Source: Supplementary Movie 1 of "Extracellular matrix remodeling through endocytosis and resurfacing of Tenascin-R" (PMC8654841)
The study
The authors ask how the extracellular matrix around neurons and synapses, made of very long-lived proteins, is remodelled. Most of the work follows Tenascin-R in rodent hippocampal cultures and brain slices; this movie concerns another matrix component.

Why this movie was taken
It belongs to a photobleaching (FRAP) assay of the hyaluronan-binding link protein HAPLN1. Rat cortical neurons in culture (21-23 days in vitro) express, from viral vectors, HAPLN1 fused to mScarlet (shown in green) and the postsynaptic density protein PSD95 fused to EGFP (shown in magenta), so display colours are not the fluorophore colours. In the assay, circular spots of 12-15 µm² around PSD95 puncta are bleached with a 561 nm laser, which affects only HAPLN1. The bleached spots are not marked here, and it is not stated whether the first frame precedes bleaching. Live confocal imaging at 37 °C, single merged panel, one image every 10 min for about 14 h (82 frames). Scale bar 3 µm. No drug treatment is mentioned.

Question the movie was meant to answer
How, if at all, do the HAPLN1 and PSD95 signals change in position and brightness over these hours?

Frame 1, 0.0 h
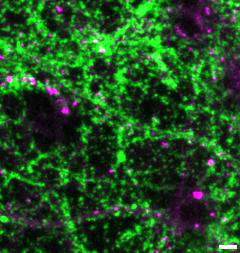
These mature cortical neurons sit in a perineuronal and perisynaptic matrix of hyaluronan chains carrying lectican proteoglycans such as aggrecan and brevican. HAPLN1, a secreted link protein, binds both partners and locks them together, while tenascin-R crosslinks the proteoglycans further. Inside the neurons, PSD95 scaffolds glutamate receptors at excitatory postsynapses, so its puncta mark where synapses meet the matrix. Bleaching HAPLN1 around these puncta tests exchange: signal should return only if unbleached HAPLN1 arrives, by diffusion, new secretion or recycling.

At this point HAPLN1 forms a dense, uneven meshwork of granules and short strands, probably pericellular matrix coating neurites, though secretory or endocytic vesicles could contribute some spots. PSD95 is sparser: compact puncta line the edge of a large HAPLN1-poor area and others lie within the mesh, a few overlapping HAPLN1 at this resolution. Its faint diffuse signal probably outlines dendrites or cell bodies. The largest PSD95 cluster, well over a micrometre across, may be several merged synapses or an effect of overexpression.

The HAPLN1-poor areas are probably cell interiors or matrix-free gaps, but some could be bleached spots, which one frame cannot settle. Whether this matrix is static or turning over is also still open.

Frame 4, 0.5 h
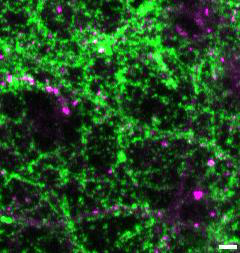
Over this half hour the HAPLN1 matrix holds its architecture: the thick strands, the dense patches and the HAPLN1-poor areas keep their places and outlines while the fine granules between them flicker. Link protein locked between hyaluronan and proteoglycan should behave this way, since freely diffusing protein would even out such differences within seconds to minutes. The whole HAPLN1 signal dims by about 4%, more likely from acquisition bleaching or slight focus change than from matrix loss. None of the HAPLN1-poor areas visibly fills, which fits cell interiors or matrix-free gaps, though slow recovery of bleached spots is not excluded.

One compact HAPLN1 body at the field's edge is already mobile. It lies about 0.8 µm further in at 0.2 h, is back at 0.3 h and spans both positions as a two-lobed body at 0.5 h, while its surroundings shift by less than 0.1 µm. A vesicle or swollen neurite moving between two places, or two such bodies, explains this better than anchored matrix.

PSD95 scaffolds stay in place, as expected of established synapses. Along the large HAPLN1-poor area, an elongated cluster resolves into two touching puncta by 0.2 h and remains so, probably neighbouring synapses shifting slightly or coming into better focus rather than one splitting.

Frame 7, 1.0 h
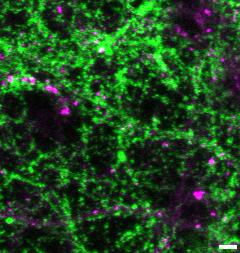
The matrix again holds its plan over this half hour: the thick HAPLN1 strands, dense patches and HAPLN1-poor areas keep their places, and no poor area visibly fills. The signal is not constant, however: HAPLN1 dims by a further 5% across the field. A loss this even, with no change of pattern, points to acquisition bleaching or focus rather than local removal of link protein. Stable placement fits protein bound into a hyaluronan-proteoglycan network, but cannot by itself exclude slow one-for-one replacement.

The compact HAPLN1 body at the field's edge is still elongated at 0.7 h and a single round spot only from 0.9 h, now almost 1 µm further into the field than at the start. Its two lobes were therefore transient, perhaps two vesicles passing or one body moving during the scan, so it is probably not anchored matrix.

PSD95 scaffolds stay put along the large HAPLN1-poor area, but their outlines shift. The pair described earlier blurs back into one elongated cluster by 1.0 h, so its separation was not lasting, while the neighbouring cluster resolves into two puncta from 0.9 h. Small synapse movements or focus and scan jitter would explain this better than splitting or fusion.

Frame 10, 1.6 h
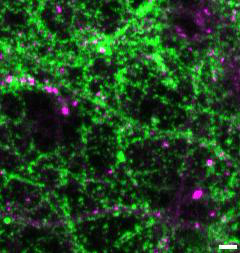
The HAPLN1 matrix remains in place, and its dimming slows to about 2% over these 40 minutes. Its thick strands and dense patches keep their form, and the HAPLN1-poor areas still do not visibly fill. This extends the case for matrix-bound link protein, without ruling out slow, balanced exchange.

One PSD95 scaffold stays embedded where a thick HAPLN1 strand meets a dense patch, overlapping HAPLN1 throughout. This is probably a synapse closely surrounded by matrix, though resolution cannot separate matrix beside the synapse from matrix above or below it.

Other PSD95 scaffolds change only in outline. The elongated cluster beside the large HAPLN1-poor area again appears as two touching puncta, and the largest cluster becomes a smoother oval; neither shows a lasting split or growth. The compact HAPLN1 body at the field's edge remains round but wavers, ending about 0.4 µm back outward, whereas its neighbours move by less than 0.1 µm. It still behaves as something more loosely held than the matrix around it.

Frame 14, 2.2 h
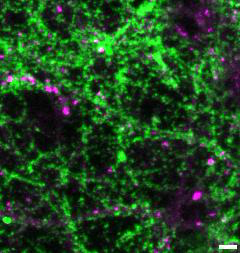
The HAPLN1 matrix again keeps its framework, with the thick strands, dense patches and main HAPLN1-poor areas all in place and almost no change in brightness over this interval, so most link protein still behaves as if bound. One short strand looks more compact at 2.2 h, but it keeps its position and this is one frame, so it need not mean remodelling.

The compact HAPLN1 body at the field's edge stretches again, round through 1.9 h and elongated at 2.1 and 2.2 h. This recurrence makes a chance scan artefact less likely and supports a deformable vesicle or swollen neurite, or two bodies meeting, though its identity remains a guess.

PSD95 scaffolds hold their sites. The faint PSD95 signal beside the largest cluster, a narrow line that probably marks a dendrite, broadens into haze by 2.2 h while the cluster itself stays compact. A slight focus shift explains this better than PSD95 leaving the synapse.

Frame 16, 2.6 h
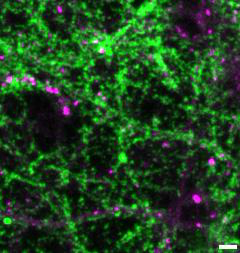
The largest PSD95 scaffold changes shape at its site while the HAPLN1 framework around it stays put. Its long axis leans one way at 2.2 h, is hard to define at 2.4 h and leans the opposite way by 2.6 h, with a shift of roughly half a micrometre, somewhat more than its neighbours move. PSDs elsewhere reshape over minutes to hours as spines move, so this is probably a synapse, or a group of them, rearranging locally, though a tilt or focus change could mimic it. It neither grows nor splits.

The faint dendrite-like PSD95 line beside it narrows again by 2.4 h, so the earlier haze was transient, as a focus shift would predict.

HAPLN1 strands and poor areas persist without visible filling. The short strand that looked compact is looser by 2.6 h, and the compact body at the field's edge is round again, so neither change lasted. Matrix-bound link protein still fits best.

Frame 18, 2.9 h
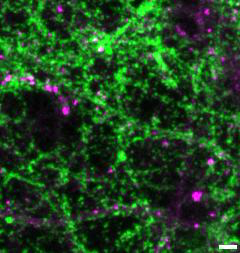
The HAPLN1 framework still holds over these 20 minutes, with only small local fluctuations. Beside a small group of PSD95 puncta inside the mesh, a short HAPLN1 patch looks more like an oblique strand at 2.9 h, but it covers the same roughly 3 µm as before. Existing bound link protein seen at slightly different sharpness or depth explains this without new deposition or a moving neurite.

The compact HAPLN1 body at the field's edge moves inward by about a third of a micrometre by 2.8 h, while the PSD95 puncta next to it shift slightly the other way. That strengthens the case that it is not anchored matrix.

PSD95 scaffolds keep their sites. The largest loses its tilt and becomes blocky by 2.9 h, so its earlier turn was not a lasting reorientation, and the pair beside the large HAPLN1-poor area separates again.

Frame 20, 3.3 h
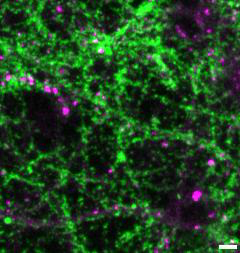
A HAPLN1 granule appears alone on the dendrite-like PSD95 line, about 3 µm from the largest cluster, at 3.3 h; it was not there at 3.1 h. Matrix crosslinked outside the cell would not arrive this fast, so a vesicle carrying HAPLN1 along or beside the dendrite is my guess, from a single frame.

Elsewhere the framework holds and no HAPLN1-poor area visibly fills, while the whole HAPLN1 signal is now about 15% below its start, mostly lost in the first hours and evenly enough to suggest acquisition bleaching or focus. The oblique patch beside the small PSD95 group keeps its length, as expected of existing matrix. One thick strand in the dense mesh looks thinner and dimmer by 3.3 h, while a PSD95 punctum at its end stands out more clearly. This could be local loss of HAPLN1, but a small depth change would also do it.

The compact HAPLN1 body at the field's edge moves back outward by roughly 0.3 µm while the PSD95 puncta beside it stay put, so it shuttles around one spot, as a loosely held vesicle or swollen neurite might. The largest PSD95 scaffold is a slanted oval again, so its outline fluctuates rather than settling, while the faint PSD95 line beside it blurs into haze again.

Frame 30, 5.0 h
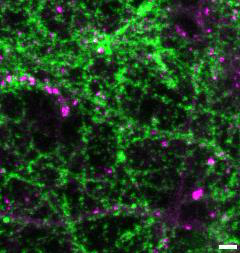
A small PSD95 scaffold near the largest cluster gives the clearest PSD95 movement so far: it holds its place until about 4.5 h, edges sideways toward the dendrite-like line by 4.7 h, then lies roughly 1.5 µm from its starting point and looks elongated at 5.0 h. Most of that shift comes in the last 20 minutes, while its neighbours barely move. Probably it sits on a mobile spine or filopodium, or is a non-synaptic PSD95 packet carried along a neurite. One punctum fading as another comes into focus could look the same.

The largest PSD95 cluster becomes two-lobed around 4.1 h, then is an oblique, elongated body from 4.5 h.

The HAPLN1 framework stays in place, though its overall signal is now about 18% below the start. Against that fall, four compact HAPLN1-poor areas, each beside PSD95 scaffolds, are about 20 to 35% brighter than at the start, while other equally dim places are not. That is what recovery of bleached spots would look like, with unbleached HAPLN1 arriving slowly; HAPLN1 building up inside or over cell bodies could also do it, since the spots are not marked.

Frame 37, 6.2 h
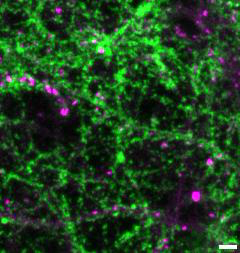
The small mobile PSD95 scaffold near the largest cluster travels farther in uneven steps. It slips back about half a micrometre at 5.2 h, then runs about 1.5 µm toward the dendrite-like line by 5.5 h, so that it lies some 2.5 µm from its starting place, stays there at 5.9 h and returns about half a micrometre by 6.2 h. The reversals argue against steady transport, but the net shift is too large for simple jitter. A long spine or filopodium bending, or a PSD95 packet moving in bouts, fits; one punctum replacing another in focus could still mimic it. A HAPLN1 granule lies just beside it at 6.2 h, perhaps cargo on the same neurite.

Two larger scaffolds become more compact in place. The cluster at the lower end of the row bordering the HAPLN1-poor area is elongated until 5.4 h and rounder from 5.5 h on, and the largest cluster loses its oblique lean from about 5.9 h. Local PSD reshaping or slight rotation is likely; neither visibly gains or loses much PSD95.

The main HAPLN1 strands and dense patches keep their places, and the dim areas beside PSD95 scaffolds go on slowly gaining signal. Bulk link protein remains anchored beside restless synapses.

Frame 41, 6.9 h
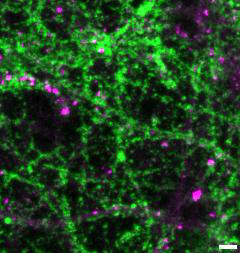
The largest PSD95 scaffold keeps remodelling in place. It is blocky at 6.2 h, leans by 6.4 h, bends around a notch at 6.6 h, forms a wedge at 6.7 h and is an oblique oval at 6.9 h. The notch, like the two lobes near 4.1 h, suggests several joined PSDs, or one folded PSD, viewed from changing angles, although scan jitter at 6.6 h may exaggerate the bend.

The small mobile scaffold nearby holds until 6.6 h, then steps outward again by about 1 µm by 6.7 h and stays there, nearly 3 µm from where it began. With its neighbours barely moving, this is a net relocation in bouts more than a sway around one base. A short HAPLN1 bar appears on the same thin rim at 6.6 h and is gone by 6.7 h, again suggesting moving HAPLN1 cargo on this neurite.

The compact HAPLN1 body at the field's edge shifts inward about half a micrometre by 6.4 h and remains there, more than the nearby PSD95 moves, so it is probably loosely held. The surrounding HAPLN1 strands stay fixed, as expected if most link protein is bound, while the dim areas beside PSD95 scaffolds continue to gain slowly.

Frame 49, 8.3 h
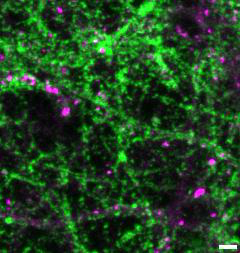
The largest PSD95 scaffold goes through a slower change of shape, on top of its frame-to-frame flicker. It becomes blocky by 7.4 h, then stretches into an oblique, lobed body by 7.6 h and keeps that lean through 8.3 h. It held a similar elongated state from about 4.5 to 5.7 h, so this cluster probably moves back and forth between arrangements rather than maturing in one direction. Joined PSDs seen from changing angles, as a spine head turns, would explain this without adding or losing PSD95.

The small mobile scaffold nearby reaches about 3 µm from its start around 7.2 h, then shifts about 0.6 µm toward the largest cluster, mostly between 7.8 and 8.1 h, more than its neighbours move.

HAPLN1 strands and dense patches persist, but HAPLN1 is no longer simply static. The four dim areas beside PSD95 scaffolds are now 40 to 60% above their starting level while the mesh is still dimmer than at first, which fits slow arrival of new or unbleached HAPLN1. A patch in the mesh about 5 µm from the largest cluster brightens to roughly twice its starting level by 8.0 h before easing back. A HAPLN1 granule also sits beside the largest cluster at 8.3 h only, probably a passing vesicle.

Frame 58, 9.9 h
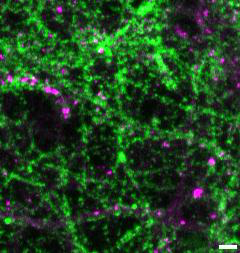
HAPLN1 gathers at one place in the mesh, about 5 µm from the largest PSD95 scaffold. The patch that had begun to brighten there grows from a few granules into a body about 3 µm long by 9.7 h, and by 9.9 h it is about three times brighter than at the start while its surroundings hardly change. Cargo accumulating in a neurite, or a HAPLN1-coated process coming into focus, is more likely than new crosslinked matrix forming so locally in two hours; whether it lasts will help decide.

The largest PSD95 scaffold keeps changing shape at its site: it bends by 8.6 h, is more upright at 9.0 h, leans again by 9.3 h and is compact and blocky at 9.9 h. These quick reversals weaken my idea of slow switching between two arrangements; continuous jostling of a synapse or cluster of synapses fits better, with small focus changes adding to it.

The small mobile scaffold nearby now stays almost still, so its movement comes in bouts. At the lower end of the row bordering the HAPLN1-poor area, another scaffold shows a small lower lobe from about 9.2 h, perhaps joined PSDs resolving rather than splitting.

The main HAPLN1 strands persist, and the dim areas beside PSD95 scaffolds keep their slow gain.

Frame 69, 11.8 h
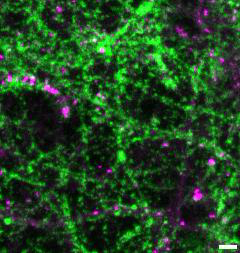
The largest PSD95 scaffold now opens into two bodies that stay touching. It is compact at 10.2 h and uneven at 10.5 h, then a small lobe stands clear of a larger one by 10.7 h, with centres roughly 1 µm apart. Unlike its earlier brief lobes, this arrangement lasts through 11.8 h, although the gap narrows again. That favours joined PSDs, or one segmented PSD on a complex spine, shifting to expose its parts over a single static scaffold. Growth or fission is not required, since neither lobe moves away and its total PSD95 does not rise.

The HAPLN1 body about 5 µm away peaks near 10.4 h at more than three times its starting brightness, then stays bright while changing between a compact and a drawn-out shape, as a filled neurite or vesicle cluster might. Short HAPLN1 bars appear from 10.7 h along the thin rim that carries the small, now nearly still, mobile scaffold, and one keeps its place to 11.8 h. Together these suggest HAPLN1 being trafficked as well as stored.

A second, fainter PSD95 punctum, glimpsed earlier, is now steadily present about 2 µm from the isolated punctum inside the mesh: a new or newly focused scaffold. The wider HAPLN1 framework persists, and the dim areas beside PSD95 scaffolds have gained 65 to 80% since the start.

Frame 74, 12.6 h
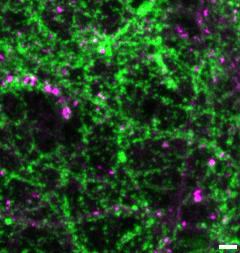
The two parts of the largest PSD95 scaffold keep rearranging against each other without separating. The smaller part broadens into a bar by 12.3 h, when the gap is clearest, then is joined to the larger one along one side at 12.4 and 12.6 h. Two bodies have now stayed in contact for nearly two hours, which supports joined PSDs, or one segmented PSD, over a passing change of outline.

The bright HAPLN1 body in the mesh starts to fade, losing about a fifth of its signal between 12.3 and 12.6 h. Stable, crosslinked matrix should not fade so fast, so cargo leaving, or a process slipping out of focus, is the better reading. On the thin rim below the largest cluster one HAPLN1 bar holds its place, and by 12.6 h a second granule lies beside the small mobile PSD95 scaffold, which stays almost still.

A faint, thin process carrying some HAPLN1 signal becomes clearer by 12.6 h between this cluster and the dendrite-like PSD95 line. It could be a spine neck or a matrix-coated axon, probably coming into focus. Beside the large HAPLN1-poor area, the elongated scaffold again resolves into two touching puncta by 12.4 h. The wider framework persists.

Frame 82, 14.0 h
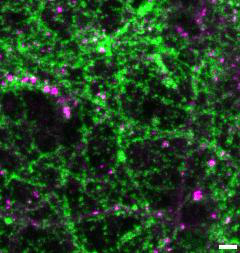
The two parts of the largest PSD95 scaffold close up again: a gap divides them through 13.3 h, narrows by 13.5 h and is gone by 13.8 h, leaving one compact body at 14.0 h. After nearly three hours apart but touching, this reversal favours joined PSDs, or one segmented PSD, changing arrangement or viewing angle over fission.

A compact HAPLN1 granule travels along the rim beside the small mobile PSD95 scaffold. It lies about 1.5 µm from it at 12.8 h and over 3 µm at 13.1 h, is back beside it at 13.5 h and is no longer distinct by 13.8 h. The stepwise out-and-back path makes one object likely; matrix-bound protein would not move so freely, so a secretory or endocytic vesicle is my guess. The scaffold itself shifts about 0.5 µm after 13.5 h. The bright HAPLN1 body in the mesh meanwhile fades toward its surroundings, so it was not lasting deposition.

The wider framework keeps its pattern but ends about 13% dimmer than at the start, while four dim areas beside PSD95 scaffolds have gained roughly 75%. Over 14 h, most HAPLN1 appears anchored, with a mobile pool, and some slowly enters those areas; without marked bleach spots I cannot call this measured exchange.

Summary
HAPLN1 locks lectican proteoglycans onto hyaluronan, building a matrix around neurites and synapses; inside neurons, PSD95 scaffolds receptors at excitatory postsynapses. From 0 to 14.0 h the main HAPLN1 strands and dense patches kept their places, as expected if most link protein is bound. Beside this stable pool, some HAPLN1 moved: a body at the field's edge shuttled, granules came and went along a thin rim (from about 6 h, clearest from 10.7 h), and one patch in the mesh brightened more than threefold to a peak near 10.4 h, then faded after 12.3 h. Vesicle traffic is the likeliest cause, though processes crossing focus could contribute.

Most PSD95 scaffolds kept their sites but changed outline between frames. The largest opened into two touching parts at 10.7 h and closed by 13.8 h. A small one nearby left its place after 4.5 h, lay about 3 µm away by 7 h and then settled, ending over 2 µm from its start beside the dendrite-like PSD95 line. Synapses, or PSD95 packets, can thus move within a matrix whose larger framework persists.

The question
For position, the answer is fairly clear: the HAPLN1 framework is recognisably the same at 0.0, 5.0, 8.3 and 14.0 h, and most PSD95 puncta stay within about a micrometre.

For brightness, HAPLN1 fell about 18% by 5.0 h and ended about 13% below its start, with little change of pattern; acquisition bleaching, focus and protein loss cannot be separated. Against this, four dim areas beside PSD95 scaffolds gained steadily, by roughly 75% over 14 h, while equally dim places elsewhere stayed nearly level. Their signal relative to the mesh about doubled but stayed near or below half of it. This looks like slow, partial recovery of bleached spots, but they are unmarked and some areas look larger than the stated spot size, so HAPLN1 accumulating in or over cell bodies remains possible. PSD95 puncta dimmed by under 10% in the first half and returned to their starting level.

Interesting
The dim areas gain HAPLN1 almost linearly for hours. If they are bleached spots, supply is slow, as by secretion or recycling rather than free diffusion; tenascin-R is reported to recycle through neurons over about 3 days (PMC8957932). Confidence is moderate. Marked spots with unbleached controls, and secretion or dynamin block, would test it.

HAPLN1 granules and a small PSD95 scaffold share one rim. One granule moved out and back over about 2 µm between 12.8 and 13.5 h, and is probably one object. Faster imaging with Rab markers and a surface-only HAPLN1 label would show whether these are secretory or endocytic vesicles. The scaffold's displacement is clear, but not that it is one synapse; a membrane fill and presynaptic marker would help.

The largest scaffold reversibly showed two parts (10.7 to 13.5 h). In mouse cortex, large PSD95 assemblies change shape over half an hour to hours and can revert (PMC5760696). A segmented PSD or adjacent synapses would explain it; super-resolution imaging of endogenous PSD95 with bassoon would distinguish them.

